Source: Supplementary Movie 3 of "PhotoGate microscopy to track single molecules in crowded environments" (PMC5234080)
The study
The authors develop a microscopy method that uses a focused laser to control how many fluorescent molecules are present in a chosen region of a living cell, so that single molecules can be followed. One test protein is APPL1, a mediator of EGFR signalling found on early endosomes and in the cytoplasm.

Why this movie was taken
It is a conventional photobleaching (FRAP) experiment, without the repeated bleaching of the boundary used in the new method. Human U2OS osteosarcoma cells transiently express APPL1 fused to GFP (shown in grey), so brightness reports unbleached APPL1-GFP; the paper says endosomes appear as brighter spots over the background. Cells were pretreated with nocodazole to immobilise endosomes. A circle 17 µm in diameter was bleached with 80 outward laser spirals of 100 ms each, then imaged by TIRF at 1 frame per second (100 ms exposure, 900 ms dark). Single panel, window 34.5 x 34.5 µm, scale bar 5 µm. The last frame is labelled 60 s; the first has no printed time.

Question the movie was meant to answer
How does APPL1-GFP fluorescence inside the bleached circle behave over time, at endosomes and in the cytoplasm?

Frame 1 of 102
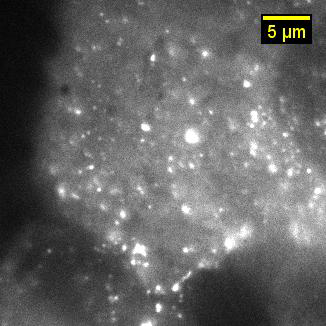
This U2OS cell divides its APPL1-GFP between two pools: protein bound to early endosomes, and protein free in the cytoplasm. From other work, APPL1 is a Rab5 effector whose BAR and PH domains dock onto the membranes of young endosomes, where it links internalised receptors such as EGFR to signalling. Docking is reversible, so each endosome should keep trading molecules with the cytosol.

Both pools look intact here. Endosomes stand out as dozens of puncta across the adherent underside of the cell, over a continuous cytoplasmic haze, and no dark disc interrupts the middle of the cell, so this is most likely the state before bleaching. The puncta vary widely in brightness. The largest, over 1 µm across near the cell centre, is probably an enlarged endosome or a cluster carrying many APPL1 copies, while faint ones may carry few or lie deeper in the TIRF field.

Nocodazole removes the microtubule tracks, so endosomes should stay near their places. Bleaching a circle will therefore ask how quickly unbleached APPL1 diffuses in from the surrounding cytoplasm, and whether it then replaces bleached molecules on resident endosomes. Returning light at an old endosome position would favour exchange over the arrival of a new vesicle.

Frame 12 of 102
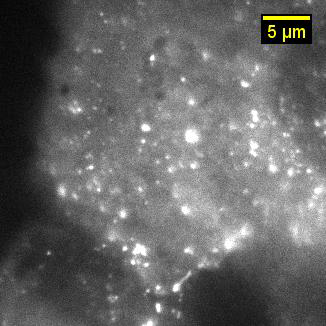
The cell is still in its unperturbed state: no bleached disc has appeared, and both the cytoplasmic haze and the bound pool of APPL1-GFP are about as bright as before. The baseline amounts to only two moments, because one picture is held through frame 11 and frame 12 is the first new view. The real time between them is not given, so neither the baseline's length nor the speed of any change can be read here.

The large endosomes, including the brightest one near the cell centre, hold their places, as expected without microtubule tracks. The small ones are less settled. A punctum in the upper part of the cell has dimmed to a diffuse patch, another to the upper right of the centre is gone from its place, and one just below a large stationary endosome has brightened. Near the left edge, a single spot now sits in a small cluster.

Nocodazole blocks long-range transport but not local jiggling, so these small endosomes are probably shifting sideways or in depth within the thin TIRF field. APPL1 binding or release could also contribute. Single small puncta will therefore be weaker evidence for exchange than the large, fixed endosomes.

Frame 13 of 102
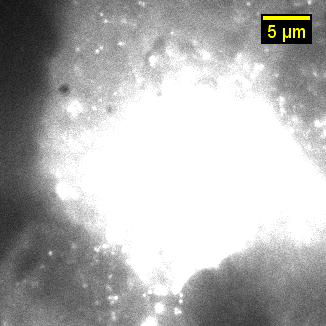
Bleaching of APPL1-GFP has begun, so the baseline ended at frame 12. The sudden flare is not APPL1 accumulating: no protein redistributes this far within one frame. The focused laser is driving GFP hard, probably through the cell's full depth rather than only the thin TIRF layer. The glow stops sharply at the dark, cell-free notch along the lower edge, so most of it comes from fluorophores inside the cell. It spreads wider than the 17 µm circle, probably through out-of-focus and scattered light, so its outline does not mark the bleached zone.

Saturation hides the central endosomes, and how much GFP has been destroyed cannot yet be read. Peripheral endosomes outside the glare largely keep their places.

Bleaching kills the chromophore, but APPL1 itself probably remains able to bind. Across 80 spirals, roughly 8 s, cytosolic molecules should diffuse through the beam, so the free pool may dim well beyond the circle.

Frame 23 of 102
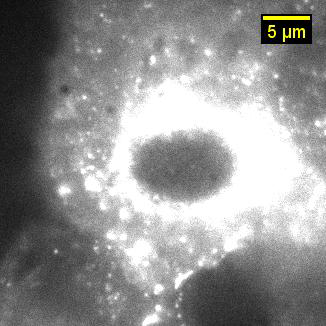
The laser is destroying GFP faster than fresh APPL1-GFP can replace it, and a depleted zone now opens in the middle of the cell. It starts as a small patch about four frames after the flare and widens steadily to an oval of about 11 by 7 µm. No endosomes stand out inside it, so both bound and free pools are losing fluorescence there. The large central endosome sits at the oval's upper edge, where the glare still hides it, so its loss cannot be judged yet. The remaining haze may be unbleached protein or stray light.

The bright rim still contains excitable GFP, probably replenished partly by cytosolic APPL1 diffusing in. The oval may reflect uneven cell thickness or a nucleus poor in APPL1; because the rim is saturated, its edge is not the bleach boundary.

The outer glow shrinks as emitters are lost, uncovering bright endosomes to the left and below. Their survival fits local bleaching of bound protein. The surrounding haze also fades, through less stray light, cytosolic depletion, or both.

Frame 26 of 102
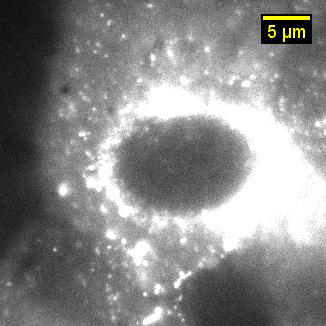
The depleted zone keeps widening because bleaching outpaces the resupply of unbleached APPL1-GFP over a growing area. The oval grows steadily from about 11 by 8 to 15 by 10 µm, keeping its proportions, and its interior dims slightly. If APPL1 from the surrounding cytoplasm is entering, the beam is destroying its GFP about as fast as it arrives. A few faint puncta survive just inside the upper left edge, perhaps incompletely bleached endosomes or ones acquiring fresh APPL1.

The rim thins unevenly. To the left and below it breaks up into separate endosomes, whereas on the right it stays saturated and strengthens toward the lower right, where the cytoplasm is probably thicker or richer in APPL1, or where the beam now delivers more light. Large endosomes outside hold their places while small ones still shift.

Bleaching has now spanned 14 frames, more than the roughly 8 s I gave at 1 s per frame, so frame count is not a safe clock here.

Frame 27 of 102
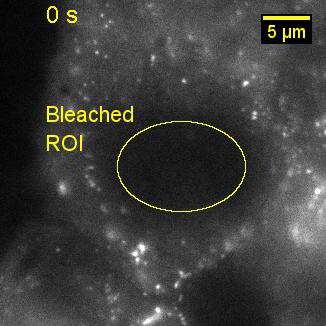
With the bleaching beam off, the cell starts its recovery clock at 0 s with almost no fluorescent APPL1-GFP in the marked oval. No cytoplasmic haze stands out there, and the only bound signal is a barely visible remnant where the large central endosome sat, so both pools have lost nearly all their signal, although the endosomes and APPL1 itself are probably still present. The sudden dimming since the last frame is mostly the end of laser-driven glare, not protein leaving.

The depleted area extends beyond the oval to roughly 17 µm across its long axis, close to the stated circle, and brightens gradually outward. Even cytoplasm well outside it is dimmer than at baseline, by about a quarter toward the top of the cell and over 40% along the left margin, whereas the neighbouring cell has lost only about a tenth. Such wide, soft-edged loss fits cytosolic APPL1 passing through the beam during bleaching, though the beam's own blur could contribute. Endosomes to the left, below and on the right remain bright, so unbleached protein lies nearby to supply recovery.

Much of the former bright rim is now dark, so its glow was not a lasting reserve of unbleached APPL1; the faint puncta at the upper left were not clear survivors either.

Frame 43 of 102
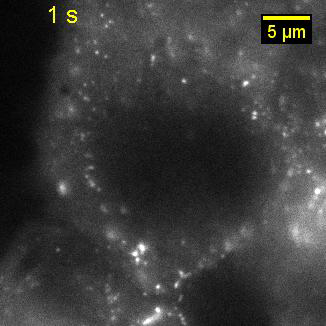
The cell's behaviour in the first second after bleaching is not recorded here. The 0 s picture is held through this stretch, and the frame stamped 1 s repeats that picture with the labels removed. The unchanged dark centre and sharp endosomes around it are therefore not evidence that APPL1 diffuses or exchanges slowly. The puncta now visible along the left margin were hidden under the label and are not newly recruited APPL1.

What the view does define is the starting condition for recovery. The zone is empty of fluorescent cytosolic protein, the cytosol next to it is partly depleted, and brighter cytoplasm lies several micrometres further out. Free cytosolic protein can move micrometres in a second, but such a wide zone with a shallow gradient at its edge should take many seconds to refill. Endosomes can regain signal only once unbleached APPL1 reaches them, so their darkness does not yet reveal how fast bound protein exchanges.

Only 1 s passes on the printed clock across these 16 frames; the 59 frames left until 60 s fit one frame per second. Times after this point could carry an offset of about 1 s.

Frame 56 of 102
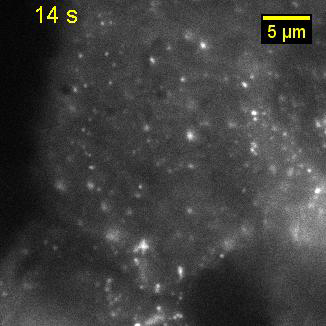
Unbleached APPL1-GFP is diffusing into the bleached zone and docking on endosomes there. The cytoplasmic haze fills in from the border, the dark centre shrinking from 3 to 7 s and almost gone by 10 s. The centre was less than half as bright as the zone's margin and is nearly level with it by 14 s. That is a plausible pace for free protein crossing several micrometres. Recovery is still under way, however: the haze keeps rising at 14 s, when the centre has regained only about a third of what it lost. The unbleached cytoplasm above and to the left dims slightly more than the neighbouring cell, as expected if it supplies these molecules on top of some bleaching by imaging.

Endosomes reappear in place rather than moving in from the edge. The large central endosome is faintly visible by 2 to 3 s and brightens through 14 s, and smaller puncta emerge around it from about 3 to 5 s, many at pre-bleach endosome sites. The central endosome gains signal in step with the haze around it, without a clear lag. This favours exchange within seconds, so cytosolic supply rather than docking probably sets much of the pace. Dark APPL1 probably leaves while fluorescent copies bind. Binding to vacant sites could contribute, and some small puncta may have drifted into the TIRF field.

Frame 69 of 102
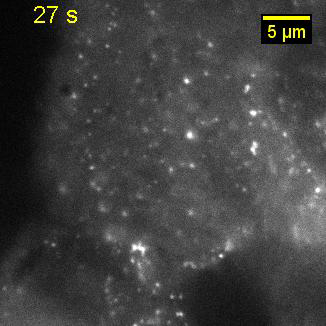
The free APPL1-GFP pool is now evenly mixed across the former zone but is still refilling. The cytoplasmic haze there brightens by about a fifth from 14 to 27 s while the neighbouring cell does not, and the centre draws level with the margin by about 19 s. The rise is thus no longer an inward front; more likely, unbleached protein is arriving from cytoplasm farther away. Some GFP may also be returning from a reversible dark state, a known complication of bleaching experiments on a scale of seconds (PMC4169462).

The bound pool recovers with it. The large central endosome holds its place and gains more slowly than before 14 s, with a brief dip at 21 s; its core now saturates the display, so its levelling may be partly clipping. The lower of two compact endosome groups at the zone's right margin, dark at 0 s, about doubles in signal over this stretch. That steady gain in place favours APPL1 docking, though tighter clustering or movement closer to the coverslip could add to it.

Small puncta appear, fade and shift within seconds, too quickly to attribute each change to binding. Beside the lower notch, an upright elongated endosome tilts over through intermediate angles between 18 and 21 s and ends curved and horizontal, so the same membrane reorients. Nocodazole leaves local endosome movement intact, and single-spot intensities do not report APPL1 exchange alone.

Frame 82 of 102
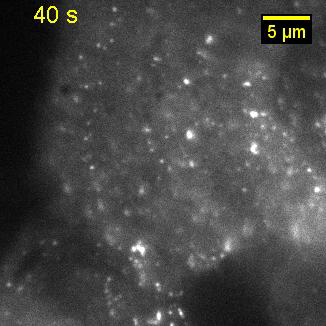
The free APPL1-GFP pool keeps refilling slowly: the cytoplasmic haze in the former zone rises by roughly another tenth from 27 to 40 s while the neighbouring cell stays level. The rise is broad, and the centre is again slightly brighter than the zone's margin, as it was before bleaching. The bound pool is therefore still following a growing supply, not yet a fixed one. The large central endosome holds its place and gains only slightly, with flicker; because its core saturates the display, a further slow gain could be hidden.

Other endosomes change one by one. The upper group at the zone's right margin enlarges at 28 to 31 s and stays bright, with small puncta beside it, so neighbouring vesicles probably cluster or tether there. Near the top of the cell, an endosome shifts about half a micrometre and brightens strongly from about 32 s to a peak near 38 s, which fits moving closer to the coverslip at least as well as new APPL1 docking. An elongated endosome above the upper group repeatedly tilts in place, and a punctum left of the central endosome brightens, then fades by 40 s. Such independent timing points to local motion superimposed on the slow general recovery.

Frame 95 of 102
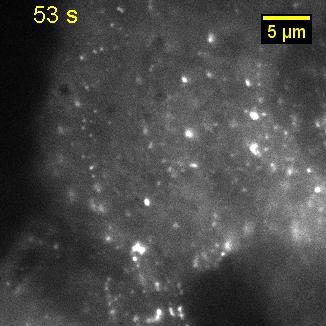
Free APPL1-GFP is still creeping back: from 40 to 53 s the cytoplasmic haze in the former zone rises by a further 8% or so relative to the neighbouring cell. The large central endosome stays put at nearly constant brightness, although its saturated core could hide a small change. The pools are approaching a steady state without having clearly reached it, and imaging may bleach part of what arrives.

The clearest change is in one endosome between the central one and the large cluster near the lower notch. A diffuse spot holds its place until 44 s, then stretches and sharpens over 45 to 47 s into a bright, elongated endosome about half a micrometre away. It drifts steadily toward the cell's lower notch, nearly 1 µm more by 53 s, turning as it goes. This is probably the same membrane rising toward the coverslip, since a burst of docking would not explain the sharpening and movement together. Its pace is roughly 0.15 µm/s. In nocodazole-treated HeLa cells, linear early-endosome runs are largely lost and passages over 1 µm are rare, though some short-range movement remains (PMC3167862), so this path is unusual; actin pushing, cytoplasmic drift or a surviving microtubule could drive it.

The endosome near the top dims by 44 to 47 s and brightens again by about 50 s, further favouring movement in depth there over steady APPL1 accumulation.

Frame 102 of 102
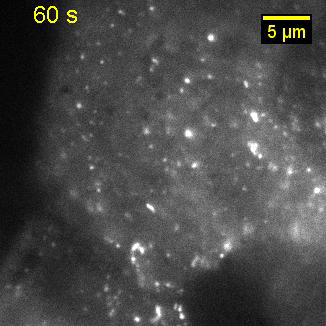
The APPL1 pools end the movie near, but not clearly at, a steady state: from 53 to 60 s the cytoplasmic haze across the former bleached zone rises only by a few percent, and the large central endosome holds its place and brightness apart from flicker. Free APPL1-GFP erased the dark disc within about 10 s but went on refilling the zone for most of the minute, and the haze ends at about two thirds of its pre-bleach brightness. One bleach therefore empties the area only briefly, and incoming fluorescent protein soon crowds it again.

What still changes clearly is membrane shape and position. The mobile endosome between the centre and the lower cluster stretches and bends from 55 s into a tilted rod just over 1 µm long, probably a tubule or two joined vesicles. It keeps its earlier heading toward the notch but slows, stepping back at 55 s and advancing only about 0.7 µm overall. The lower cluster opens into a clear arch by 57 s, and a small punctum becomes distinct at the end of the lower right-margin group. The endosome near the top dims at 55 s and brightens again by 57 s, more like depth fluctuation than APPL1 turnover.

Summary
APPL1-GFP in this U2OS cell moves between a free cytoplasmic pool and a pool reversibly docked on early endosomes. Both were intact through frame 12. From frame 13 the laser destroyed GFP in the cell centre, and at 0 s (frame 27) a zone about 17 µm across was dark except for a faint remnant of the large central endosome. Cytoplasm outside it was also dimmer than before, which fits cytosolic molecules passing through the beam during the long bleach.

The picture stamped 1 s repeats the 0 s one, so recovery can be read only from 2 s. Unbleached APPL1-GFP spread inward from the surrounding cytoplasm: the dark centre shrank from 3 to 7 s and was almost gone by 10 s. The haze then rose more evenly and ever more slowly until 60 s, probably fed from farther away. The central endosome brightened in its old place in step with the haze through 14 s, then slowly approached a plateau partly hidden by display saturation. Haze in the zone ended at about two thirds of its pre-bleach brightness, so the cell had redistributed a smaller fluorescent supply. Individual endosomes kept shifting and changing shape.

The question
Cytoplasmic APPL1-GFP is lost inside the circle and returns from its border. The dark disc vanishes within about 10 s, but brightness climbs with a time constant near 20 s: about half of the rise has occurred by 14 s, and it is still creeping up at 60 s. Endosomes lose nearly all their signal too. They regain it along with the cytoplasm, without a clear lag, about half of the later puncta lying within 0.5 µm of a pre-bleach endosome against about one in six by chance. One bleach therefore clears the area only briefly; in the companion movie with repeated boundary bleaching, the circle is still dark after more than 40 s.

The movie answers this clearly for the course of recovery: frame 1 shows the starting state, frame 27 the depletion, frames 44 to 56 the fast refilling, and frames 56 to 102 the slow tail. It answers only partly for exchange. Cytosolic depletion, imaging bleaching, possible return of GFP from reversible dark states, endosome movement and saturation prevent reading an exchange rate or immobile fraction, and fluorescence alone cannot separate replacement from new binding.

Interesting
First, the central endosome ends dimmer than it started. Around its saturated core it regains about half its signal, not far below the haze's two thirds, so the smaller fluorescent supply could explain most of it; some APPL1 that does not exchange could explain the rest. I am confident of the dimming, not of the cause. Bleaching that endosome alone, unsaturated and normalised to nearby cytosol, would distinguish them.

Second, one elongated endosome travels nearly 1 µm from 47 to 53 s despite nocodazole, then slows and stretches while keeping its heading. Actin forces, cytoplasmic drift or surviving microtubules could move it. The motion is clear; the mechanism is a guess. Tracking it with microtubule and actin labels, with and without latrunculin, would test this.

Third, endosomes rearrange locally: the upper group at the right margin enlarges by 31 s, and the cluster near the lower notch becomes an arch by 57 s. This could be tethering, fusion or tubulation, or only tilt within the TIRF field. I am moderately sure membranes rearrange. Fast volumetric imaging with Rab5 and a lumenal cargo would show whether they join.

